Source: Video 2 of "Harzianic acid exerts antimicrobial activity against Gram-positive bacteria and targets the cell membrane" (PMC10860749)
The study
Harzianic acid (HA) is a small molecule made by fungi, earlier reported to have antimicrobial activity, but how it acts on bacteria was little known. The authors use time-lapse imaging of live, stained Bacillus subtilis to compare the changes over time caused by HA with those caused by antibiotics of known action.

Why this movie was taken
It is the HA-treated series; companion movies show a solvent control (1% DMSO) and nisin. Wild-type B. subtilis strain 168 on an agarose pad receives HA at 2.5 × MIC (minimum inhibitory concentration). Red is FM4-64 (cell membrane); green is SYTO-9 (nucleoid, the bacterial DNA). Single view, both colours merged, spinning disk confocal, one image every 3 min, 11 frames; the printed clock (h:min:s) runs from 0 to 30 min. The methods say the compound is added after the second image of a 45 min recording; whether this clip includes the images before addition is not stated. Scale bar 5 µm.

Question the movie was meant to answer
What happens over time to the membrane signal, the nucleoid signal and the size of the cells during HA treatment?

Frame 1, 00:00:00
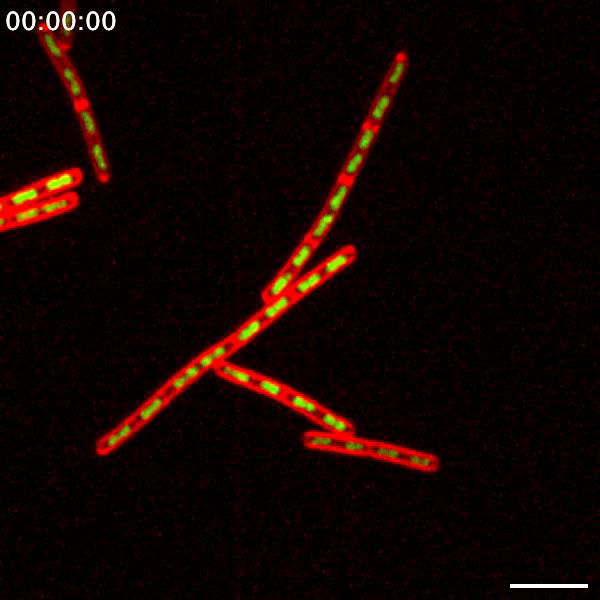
These *Bacillus subtilis* cells are growing rods, many still joined end to end because daughters often stay attached through shared wall after division. Each cell is bounded by one cytoplasmic membrane beneath a thick peptidoglycan wall. The membrane holds the ion gradients and the wall-building and division machinery, while the wall resists turgor and keeps the rod shape. FM4-64 fluoresces when inserted in lipid, so it reports the membrane, and SYTO-9 bound to DNA reports the nucleoid.

At this point the cells look intact and in active growth. FM4-64 traces smooth, continuous outlines without obvious patches or gaps, and brighter cross-bands in the upper chains mark septa, where two membranes lie side by side. Between these bands the nucleoids sit in pairs, compact and evenly spaced, and several are two-lobed, as expected of chromosomes being replicated and segregated. Staining strength differs between chains, probably from uneven dye uptake or focal height, so each cell is best compared with itself later.

The experiment asks which part harzianic acid disturbs first. Membrane damage, DNA disruption and loss of turgor or growth should each alter the membrane signal, nucleoids and cell size differently. The frame cannot tell whether the compound is already present, but no damage is visible yet.

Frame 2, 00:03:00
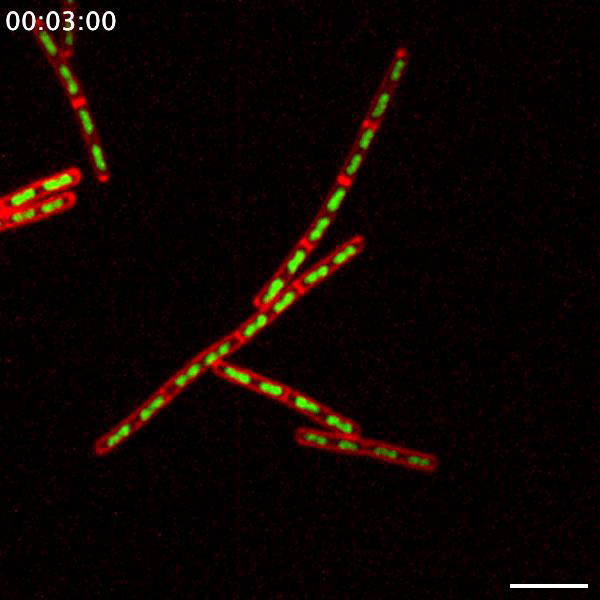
The cells are still growing, so wall synthesis and turgor-driven extension are working: the chains lengthen by about 3–5% in 3 min, seen both end to end and as widening spacing between nucleoids, with no change in width. If kept up, that pace would double length in roughly 45–65 min, in the range of the cells given solvent alone in the companion movie. Either harzianic acid is not yet present or it has not yet stopped elongation.

FM4-64 falls along the side membranes, most clearly in the central and lower chains, yet the outlines stay continuous and nothing suggests lysis. Septa now stand out between nucleoid pairs; most were probably hidden by the stronger signal before rather than built in this interval. FM4-64 also dims in the solvent control, so bleaching, dye redistribution or a slight focus change could explain it, and it is not yet evidence of membrane damage. Nucleoids remain compact, paired and often two-lobed. Their stronger SYTO-9 signal probably reflects continuing dye uptake or sharper focus, since DNA could not increase this much in 3 min.

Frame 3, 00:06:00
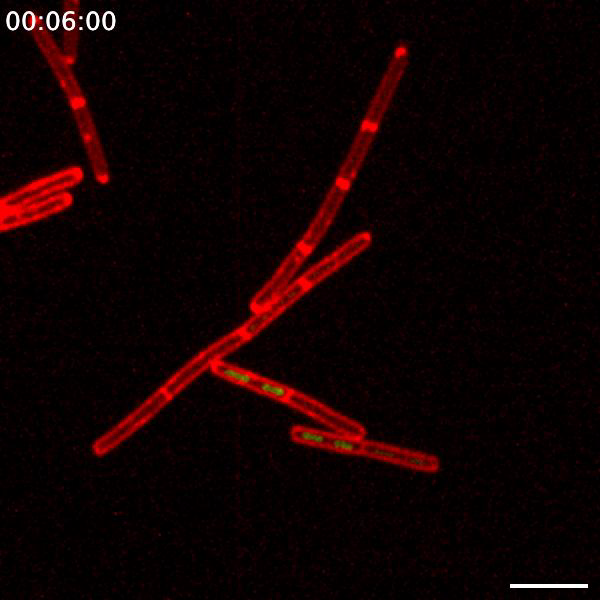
The cells abruptly lose SYTO-9 signal from their nucleoids, probably because harzianic acid has reached them and disturbed their membranes; the timing fits addition after the second image. The loss goes cell by cell. In the short central chain, one cell keeps two dim nucleoids while its sister across the septum has gone dark, and the lowest chain is similarly uneven. Bleaching or defocus would not respect septa, so each membrane-bound compartment seems to fail separately. Remaining nucleoids keep their paired positions, suggesting that dye leaves the DNA rather than the DNA being destroyed. Depolarization or leakiness could release this cationic dye, though direct displacement or quenching remains possible.

FM4-64 strengthens along most outlines, with bright patches at septa and poles and small new foci in the upper-left chain, so the earlier dimming was not lasting lipid loss. The envelopes remain continuous. Cells have not yet lost turgor: the lowest chain, which still holds some SYTO-9, lengthened by about 4–5%, and the dark upper and long central chains by 2–3% without narrowing. Growth may be slowing where the signal has failed, but 2–3% is still within the pace of the solvent control.

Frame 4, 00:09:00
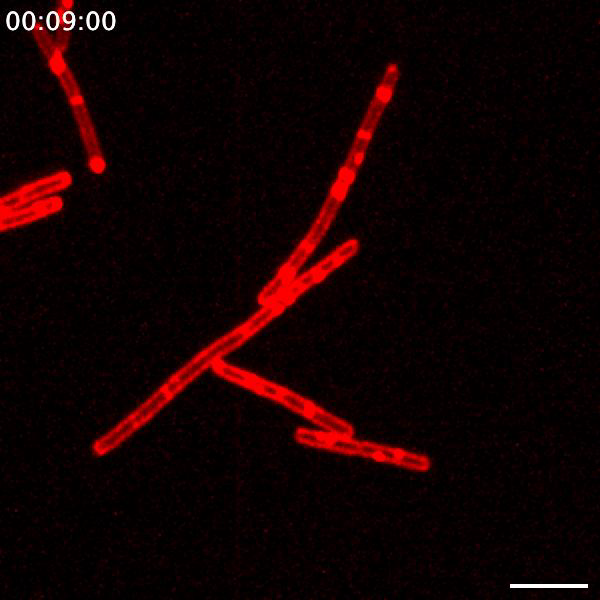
The cells now shrink, which points to lost turgor: as solutes and water leave, the stretched elastic wall relaxes. Chains that were lengthening until now shorten end to end by roughly 4% in the long central chain and 8–10% in the uppermost and lowest ones. These last two also become nearly a tenth narrower, while the long central chain has barely narrowed yet. Contraction in both directions within 3 min is too fast for wall breakdown to be the likely cause. SYTO-9 is gone from every nucleoid, including the four that were clearest before. Shrinkage after dye loss favours a leaky membrane over simple dye displacement or depolarization alone, though neither dye measures leakage directly.

FM4-64 brightens again and gathers into thick patches at septa and along side walls where no septum was seen. In the central and lower chains, these patches break the dark cell interior into short islands. Membrane left in excess by the shrinking wall is probably folding or clumping inward, while easier dye entry could add to the signal. Outlines still persist, so the cells are collapsing without visible lysis.

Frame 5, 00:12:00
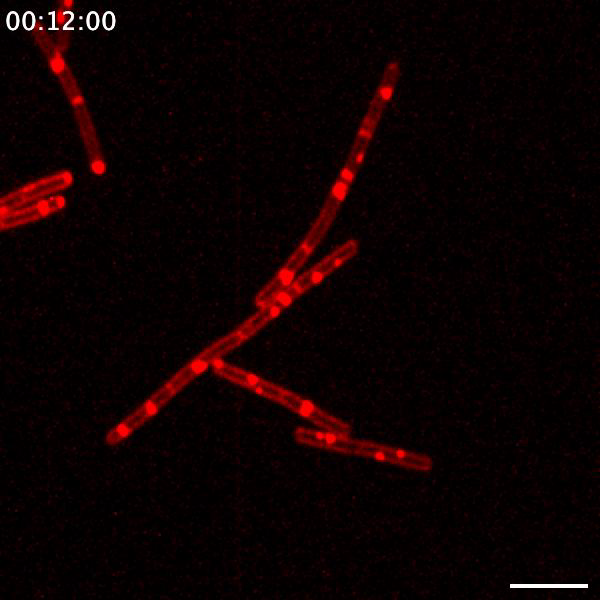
The cells now gather membrane into compact, rounded foci, so the thick patches of the last frame look like an intermediate stage. FM4-64 fades along side walls and poles while sharp foci stand out at septa and off-septum positions, including new ones in the long central chain and near the pole of a left-hand cell. Bleaching could dim the walls but would not create foci. Lipid is probably collapsing into inward folds or stacks, or bulging outward where foci reach past the outline. In other work on *B. subtilis*, octenidine foci proved to be membrane invaginations, but foci made by the uncoupler CCCP were fluid patches without folds (PMC9128513), so foci alone do not prove folding.

Thin outlines persist and the dark interior reopens between foci, so the patches had not divided the cells. SYTO-9 does not return, consistent with lasting membrane failure. Only the long central chain clearly shortens further, by about 5%, mostly from its free end, and it now narrows by a similar fraction. It lost SYTO-9 before the lowest chain yet finishes collapsing after it, so dye loss and turgor loss are not tightly coupled. Lysis is still not visible.

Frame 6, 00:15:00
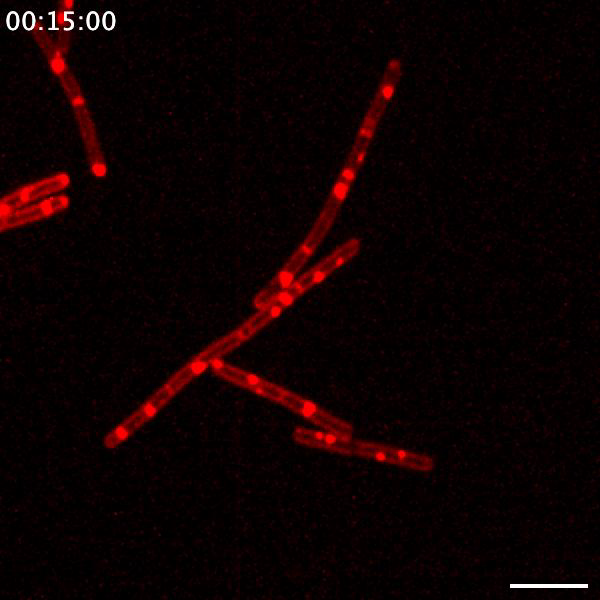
The cells have stopped shrinking and start to lengthen slightly, with a damaged envelope. Every chain that can be followed gains about 1–2%, and the spacing between foci opens too, so the change is not only in how bright the ends look. The cells stay as narrow as after the collapse. The pace is below the earlier growth and does not show recovery, particularly as SYTO-9 has not returned to any nucleoid; elastic or osmotic re-extension is one possible cause.

The cells keep most large FM4-64 foci in the same places, so these are probably stable, anchored membrane folds or stacks rather than freely drifting vesicles. Remodelling is slower but not finished: one left-hand cell turns a faint side-wall patch into a strong focus, while a few small foci elsewhere weaken, perhaps by merging or leaving focus. Thin outlines still surround most dark interiors, but FM4-64 has now dropped to about half at the junction between the two cells of the lowest chain. Lipid may be withdrawing there, or the sister cells may be parting. No cell visibly lyses.

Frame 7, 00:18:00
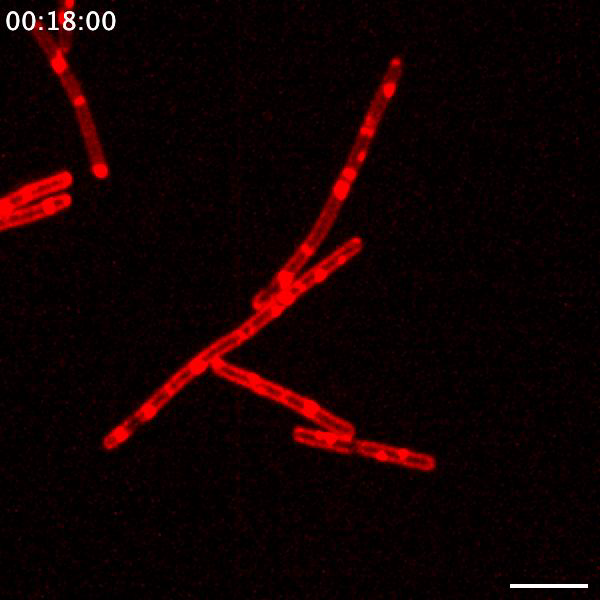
The cells are slowly re-extending rather than simply resting. The chains lengthen by about 1–2% again and most foci within them spread apart by a similar amount, so brighter cell ends alone cannot explain it. The pace is less than half of the pre-collapse growth, no nucleoid regains SYTO-9, and the cells remain narrow. Returning turgor should swell a rod in width as well as length, so water re-entry alone fits poorly; slow axial yielding of the wall or residual wall extension is also possible.

FM4-64 strengthens along most outlines, most in the central and lower chains, while the main foci hold their positions. A focus change or more dye reaching the damaged membranes could cause this. Against that rise, the membrane between the two strong foci nearest the long central chain's free end fades to well under half of the chain's typical signal, and the junction in the lowest chain stays dark. A general brightness change cannot make such gaps, so lipid is probably being drawn out of parts of the envelope, perhaps into the neighbouring foci. No cell visibly lyses.

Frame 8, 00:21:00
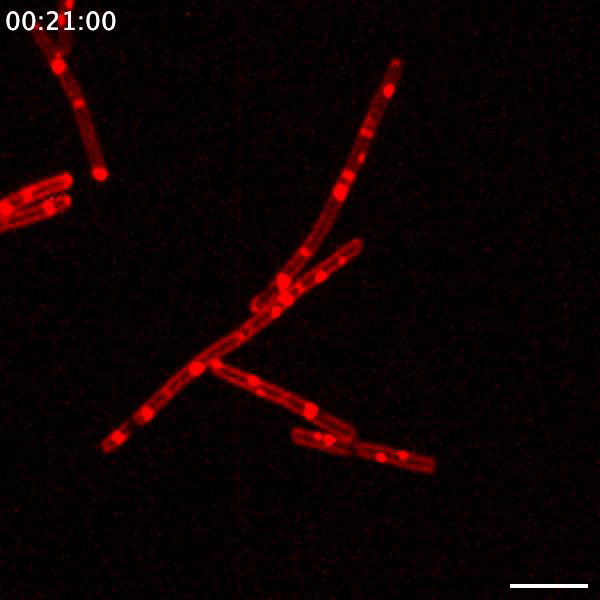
The cells continue their slow re-extension for a third interval. The chains gain only about 1% or slightly more, and the spacing of their foci opens by no more than that, without any widening. A slowing creep along the axis fits gradual wall yielding better than swelling by returning water, though residual wall extension is still possible. No nucleoid regains SYTO-9, so nothing indicates recovery.

The cells keep their main FM4-64 foci in place while the side walls and poles dim, undoing most of the last rise. Focus or dye fluctuation is now a likelier reason for that rise than more dye reaching the membranes. With less surrounding signal the foci stand out again as discrete spots, including two on nearly opposite walls of one lower cell, probably separate membrane folds or stacks rather than a complete cross-wall.

The envelope's membrane becomes patchier. The gap near the long central chain's free end deepens to about a third of the chain's typical signal. One side wall beside the large focus in the terminal cell of the short central chain now fades, and a wall beside the focus at the upper chain's lower end is faint too. That the losses lie next to foci suggests that foci grow, or are held, at the expense of nearby membrane. No cell visibly lyses.

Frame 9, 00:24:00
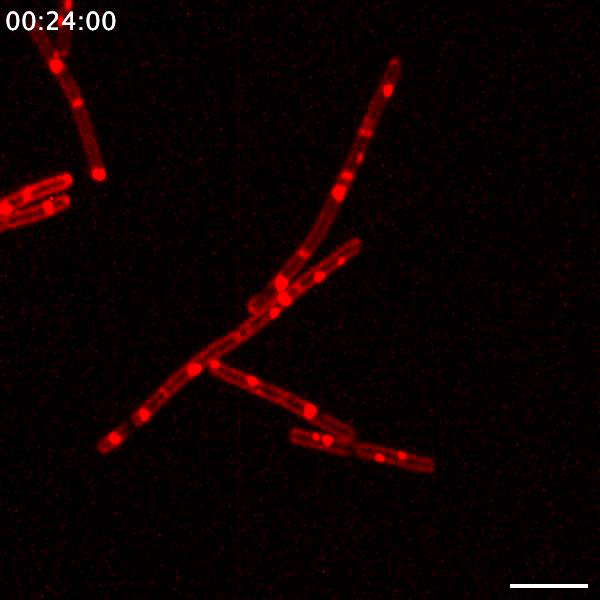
The cells are still creeping longer by about 1%, including the lower chains, with a similar or somewhat larger opening between their foci and no widening. No nucleoid regains SYTO-9, so this is not recovery. The gradual slowing suits wall yielding or elastic re-extension nearing its limit better than resumed growth.

The cells keep their large FM4-64 foci at fixed sites, so these membrane folds or stacks probably remain anchored. The smaller of the two spots on opposite walls of one lower cell dims but stays visible in place. Since FM4-64 falls over most of the cell outlines at the same time, focus or dye signal can account for much of this.

The gaps persist. Membrane near the free end of the long central chain and at the junction in the lowest chain stays very faint, and the walls beside large foci in the short central and upper chains have not refilled. Lipid has probably withdrawn locally, and either cannot flow back or is held in the foci. Elsewhere the outlines persist, and no cell visibly lyses.

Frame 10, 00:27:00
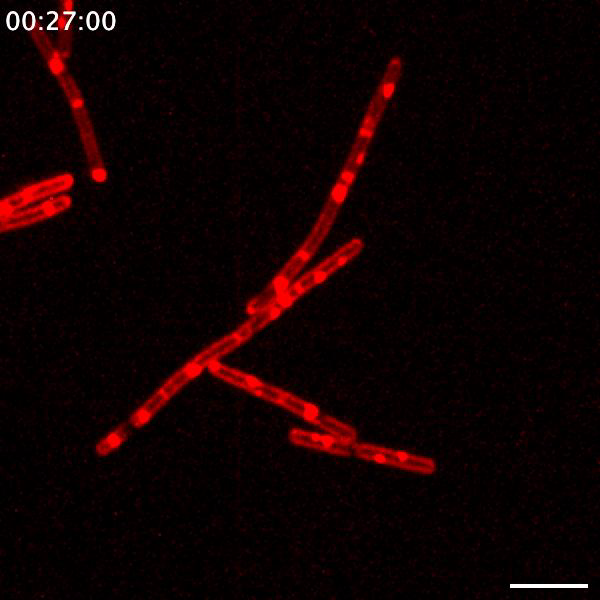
The cells extend more slowly still: the upper and long central chains lengthen by about 1%, and foci in the lower chains separate by less than can be measured. Wall yielding or elastic re-extension seems to be nearing its limit. The cells remain narrow and no nucleoid regains SYTO-9, so nothing suggests recovery.

FM4-64 rises along nearly all outlines and foci together, another swing of the kind seen before, so it probably reflects focus or dye signal rather than new membrane. The large foci stay at the same sites, and the small spot opposite its partner in the lower cell brightens with everything else.

The gaps do not fill during this rise. Membrane between the two strong foci near the long central chain's free end stays at about a quarter of the chain's typical signal while neighbouring walls brighten, and the faint wall stretches beside foci in the short central and upper chains also persist. This favours local lipid depletion over a general signal loss, though local tilt could contribute. No cell visibly lyses.

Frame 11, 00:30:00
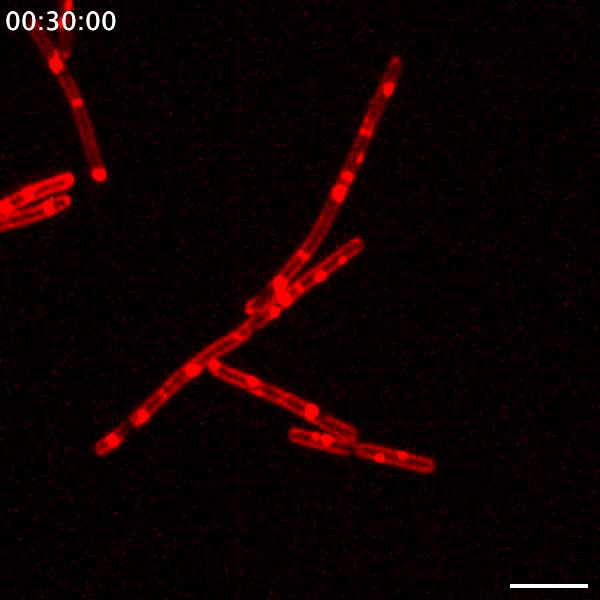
The cells end the movie with no sign of recovery, with damaged envelopes but no visible lysis. The upper and long central chains gain less than about 1%, the lower ones too little to measure, and no nucleoid regains SYTO-9.

FM4-64 dims slightly overall, another swing, while the large foci stay in place. Summed over the intervals, the slow re-extension has restored most of the length lost in the collapse, yet the cells are still about a tenth narrower than before it and the foci have not been drawn back into the walls. Length without width argues against full return of turgor. Persisting foci weaken my idea that they are simply surplus membrane from shrinkage; a lasting change in lipid packing or membrane attachment may hold them. The faint membrane near the long central chain's free end, and beside large foci in other chains, remains, supporting local depletion.

Overall, SYTO-9 loss began first, followed by shrinkage and membrane clumping, then local thinning of the outlines. That order fits harzianic acid acting on the membrane, but the dyes show neither leakage nor its molecular target directly, and viability was not tested.

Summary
*B. subtilis* rods keep their shape because turgor stretches a wall that lies over one continuous membrane. At 0–3 min the cells were intact, with smooth FM4-64 outlines and paired nucleoids, and the chains lengthened by about 3–5%. By 6 min SYTO-9 was failing compartment by compartment, and by 9 min every visible nucleoid had lost its signal. Between 6 and 9 min the chains shortened by roughly 4–10%; the long central chain lost another 5% by 12 min. Cells also became about a tenth narrower, which together suggests lost turgor. FM4-64 gathered into thick patches and by 12–15 min into rounded foci, probably membrane folds or stacks, that stayed at largely fixed sites. From 15–21 min membrane became faint next to several foci and at one cell junction, and did not refill.

From 12 min the chains slowly re-extended by about 6–8%, slowing throughout, to end 3–9% longer than at the start and close to their longest. Width did not recover and SYTO-9 did not return. No cell visibly lysed. The sequence fits early membrane failure.

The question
The movie answers the descriptive question clearly. FM4-64 changes from smooth outlines (0 min) to patches (9 min), then lasting foci (12–30 min) with local gaps (from about 15–18 min); its overall brightness fluctuates and is a poor measure. SYTO-9 fades unevenly at 6 min, is gone by 9 min and never returns, which shows lost dye signal rather than proven DNA loss. Cell length rises until 6 min, drops by 9–12 min, then slowly recovers; width drops by 9–12 min and stays low.

The companion movies support the reading. With DMSO alone, cells lengthen by 30–40% in 30 min, keep their width and SYTO-9 signal, and form no foci. Nisin, a known pore former, also causes SYTO-9 loss, foci and shrinkage in both directions, at 9–12 min. The match supports a membrane effect but does not prove the same mechanism. Addition time is inferred, and leakage and potential were not measured.

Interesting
First, neighbouring cells in one chain lost SYTO-9 at different times (6 min), and dye loss did not predict collapse: the long central chain went dark before the lowest one but finished shrinking later. Each compartment may cross its own damage threshold. I am confident of the unevenness, not its cause. Imaging every few seconds with a potential dye, propidium iodide and a fluorescent nucleoid protein would separate depolarization, leakage and dye displacement.

Second, cells regained length but not width, while their foci persisted (12–30 min). Swelling by returning water should also widen them, so slow axial yielding of the wall or residual wall extension is worth considering. A nisin-treated chain also regains about 5–6% of length while staying narrow, so this may be a general after-effect of membrane failure. I am sure of the re-extension, unsure of its mechanism. Wall-synthesis inhibitors, osmotic shifts and a wall-precursor label could test it.

Third, membrane signal became very faint between two foci near the long central chain's free end (from 18 min), beside large foci in two other chains (clear from 21 min), and at the junction in the lowest chain (from 15 min). Lipid may be withdrawing into foci; at the junction, daughters may be separating. The gaps survived brightness rises at 18 and 27 min, so I am fairly sure of the local loss of signal, less of its cause. Octenidine foci in this species proved to be invaginations, but CCCP foci did not (PMC9128513); z-stacks, electron microscopy and a wall stain would help.

